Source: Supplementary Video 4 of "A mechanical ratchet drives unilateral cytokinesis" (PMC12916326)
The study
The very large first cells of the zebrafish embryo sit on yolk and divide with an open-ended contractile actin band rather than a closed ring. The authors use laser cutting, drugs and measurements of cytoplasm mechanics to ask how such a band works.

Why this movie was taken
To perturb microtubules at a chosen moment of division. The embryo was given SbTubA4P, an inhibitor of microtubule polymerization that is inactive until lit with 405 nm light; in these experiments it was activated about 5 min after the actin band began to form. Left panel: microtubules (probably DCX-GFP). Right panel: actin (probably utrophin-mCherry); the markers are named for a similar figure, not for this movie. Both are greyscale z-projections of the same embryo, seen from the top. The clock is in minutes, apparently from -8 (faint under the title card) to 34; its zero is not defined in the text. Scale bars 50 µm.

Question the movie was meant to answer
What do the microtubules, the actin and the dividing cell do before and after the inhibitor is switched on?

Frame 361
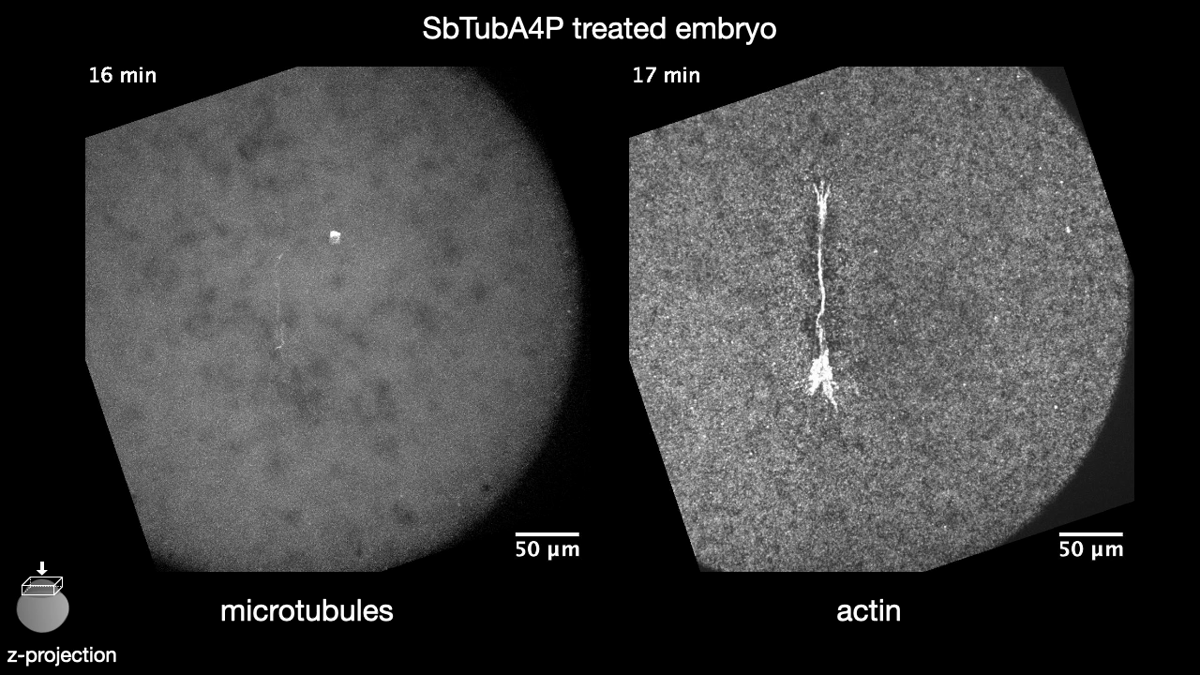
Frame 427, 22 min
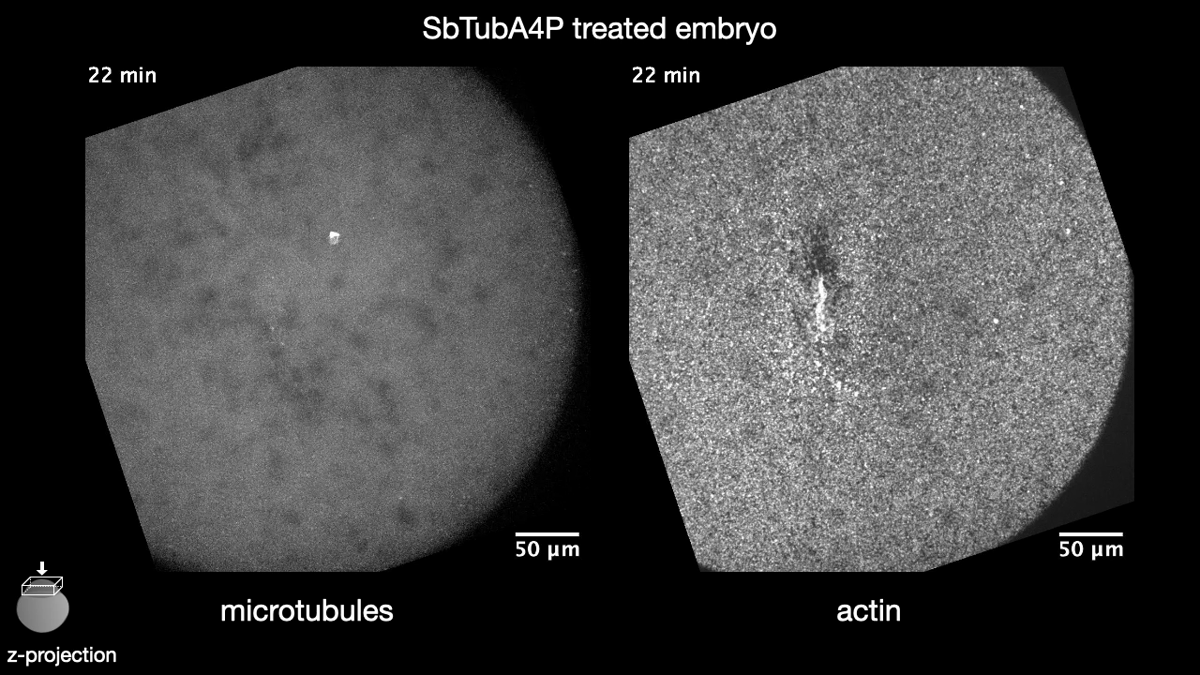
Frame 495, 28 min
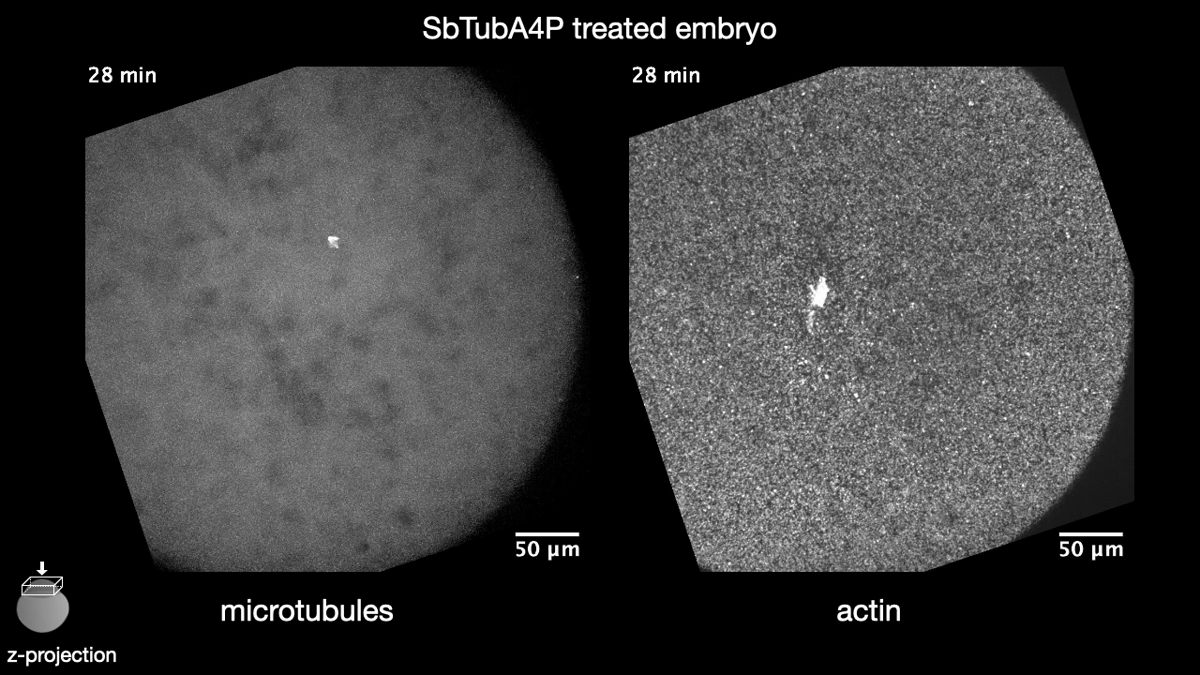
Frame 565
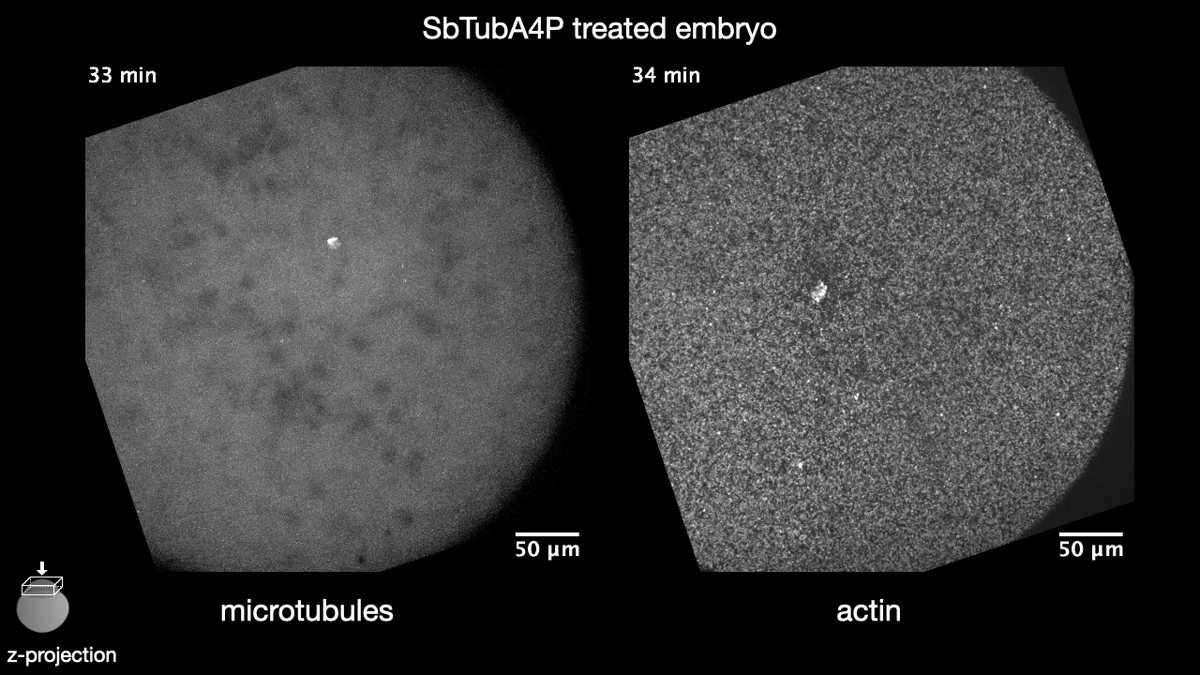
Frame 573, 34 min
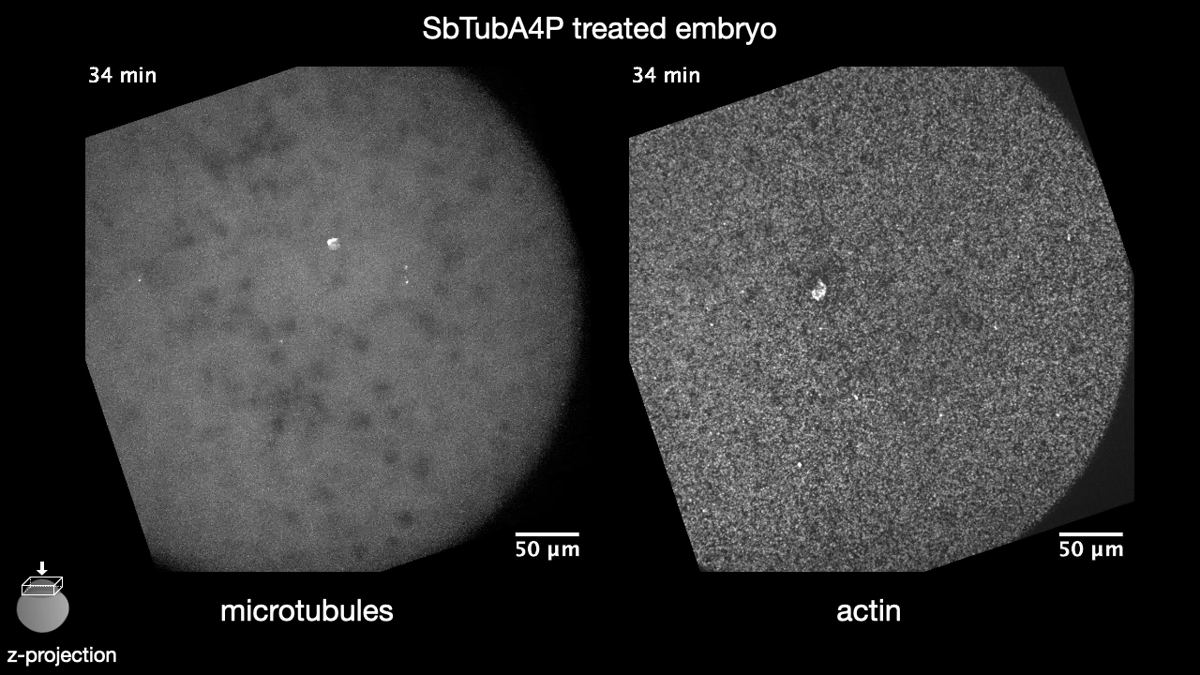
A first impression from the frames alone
The failed band ends as a clump at the position of the old spindle midzone. Seen: once the side with the narrow tuft is cut off, the remaining band collapses asymmetrically. One end stays nearly fixed while the brush side draws in. Registering the two panels by their identical outlines, the final clump lies within a few micrometres of where the paired midzone lobes sat before the pulse. Inference: a midzone-derived structure such as a midbody-like body, stable crosslinked actin or a membrane pocket may anchor actin there after the microtubules are gone. The site is also close to the geometric middle and oldest part of the band, so symmetric collapse or filament age could give the same position.

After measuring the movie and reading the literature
Failed division band ends near its own middle
In one zebrafish egg cell whose microtubules were removed mid-division, the actin band collapsed to a clump that lies, in the top view, close to both the old spindle's position and the band's own middle, so the spindle remnant cannot be shown to hold it.

The cause cannot be settled here: no opened movie carries a midzone or membrane marker, and none shows, with this drug and the spindle visible from above, a band centred away from the spindle. What follows rests on one embryo, with two other inhibitor movies as partial checks.

Seen: after activation the actin band shortens, forms brush-like ends, breaks near its upper tuft and condenses into a clump. With the panels registered to 1-2 pixels, the clump lies 6-9 µm from the midpoint of the old spindle lobes and stays there from frame 501 to the end. The collapse is lopsided: the cut end creeps about 15 µm, while the brush side is drawn in about 80 µm and sheds specks. So the observation holds, in 1 of 1 embryo.

Does the spindle remnant hold the actin? The position does not show it. The middle of the intact band (y 169-184 in two segmentations), the place where the band first appeared (y 174-175) and the lobes (about 171) are all within a few micrometres of the clump (178). A band that starts above the spindle and grows both ways gives this for free. In Video 8, the other top view with the inhibitor, the remnant also ends near the middle of the band zone, roughly 13 µm away, but the spindle stage is not shown. 

Depth is visible in one movie, Video 13. The furrow tip sinks to the lobes' level, then regresses, and a bright remnant ends at the cortex about 80 µm above where the lobes had been. This speaks against a fixed anchor at the spindle in that embryo. It does not exclude a body carried by the furrow tip, since the remnant is bright in the microtubule channel and only about 7 µm sideways of the lobes; but that signal is first seen well above them. Whether it is the same object as the main movie's clump is assumed.

Two measurements go against simple contraction to the middle. After the break the remnant's midpoint was 31 µm from where it ended, and before the break the flow's zero was at y 190-200, 10-17 µm from the clump, though biased by a static feature. Some residual attachment or drag near the centre is therefore likely; a membrane pocket is the simplest candidate, untested. 

The paper reports the collapse and furrow reversal, shows a remnant in Fig. 3b, and ends its figure of apparently this embryo at 16 min. The nearest other paper opened (PMC2686166) ties the medial furrow to spindle signals, but for induction. The remaining new part is small: where one collapsed band ended.

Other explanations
The first two can act together with the best explanation, so the figures are not exclusive.
1. Membrane pocket or deepest fold as last holder: about 35%. For: pivot kept after the break; Video 13 furrow regresses with the remnant to the cortex. Against: no membrane marker.
2. Oldest or most crosslinked part: about 25%. Cannot be separated: first dark line centred at y 174-175, same place as middle and lobes.
3. Midzone-derived anchor: about 10%. For: 6-9 µm match in projection; pivot kept; in Video 13 the furrow tip (y about 377) reached the lobes' depth (y 351-371), the remnant is DCX-bright and lies only about 7 µm sideways of the lobes. Against: that remnant ends about 80 µm above the lobes; its DCX signal is first seen at frames 335-340 at y 280-287, about 50 µm above the lobes and with none tracked upward from them; no clear DCX clump in the main movie.
4. Projection or registration artefact: under 5% for the projected position; depth is not visible in the main movie.
5. Chance: about 15%; one embryo.

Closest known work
PMC12916326 (source, opened): same collapse, furrow reversal and, in Fig. 3b, a remnant. Left as new: the measured place of the last clump and its 31 µm offset from the post-break midpoint, in one embryo. 
PMC2686166 (opened, search passages): zebrafish aurora B mutant with furrow and F-actin only in the medial region; midzone and spindle signals proposed for medial furrow induction. Same: the furrow's centre is special and spindle-linked. Differs: induction in fixed embryos, not the end point of a collapse. 
PMC5584170 and PMC5077295 (abstract openings only, not opened): yeast ring material clustering without turnover, and actin bundles expelled from contracting rings; loose resemblance.

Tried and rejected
Coarse cross-correlation velocities were biased by static features; replaced by a structure tensor checked on a synthetic contraction. Early band-extent detection works only at frames 120-128. After frame 442 the extent detector merges shed specks; a check is used instead. Video 13 tip detection is false at frames 280, 400 and others where the signal fades; its composite saturates, so actin inside the DCX-bright remnant cannot be separated, and its identity with the main movie's clump is assumed. A first Video 8 measurement failed because the crop included the black border; repeated with a clean region, where bright specks in middle frames scatter from -37 to -10 px and the upper band end is only partly detected before frame 272; its scale bar (roughly 46 px) was read by eye.
Earlier wording that the middle predicts the site better than the midzone was dropped: the two cannot be told apart.

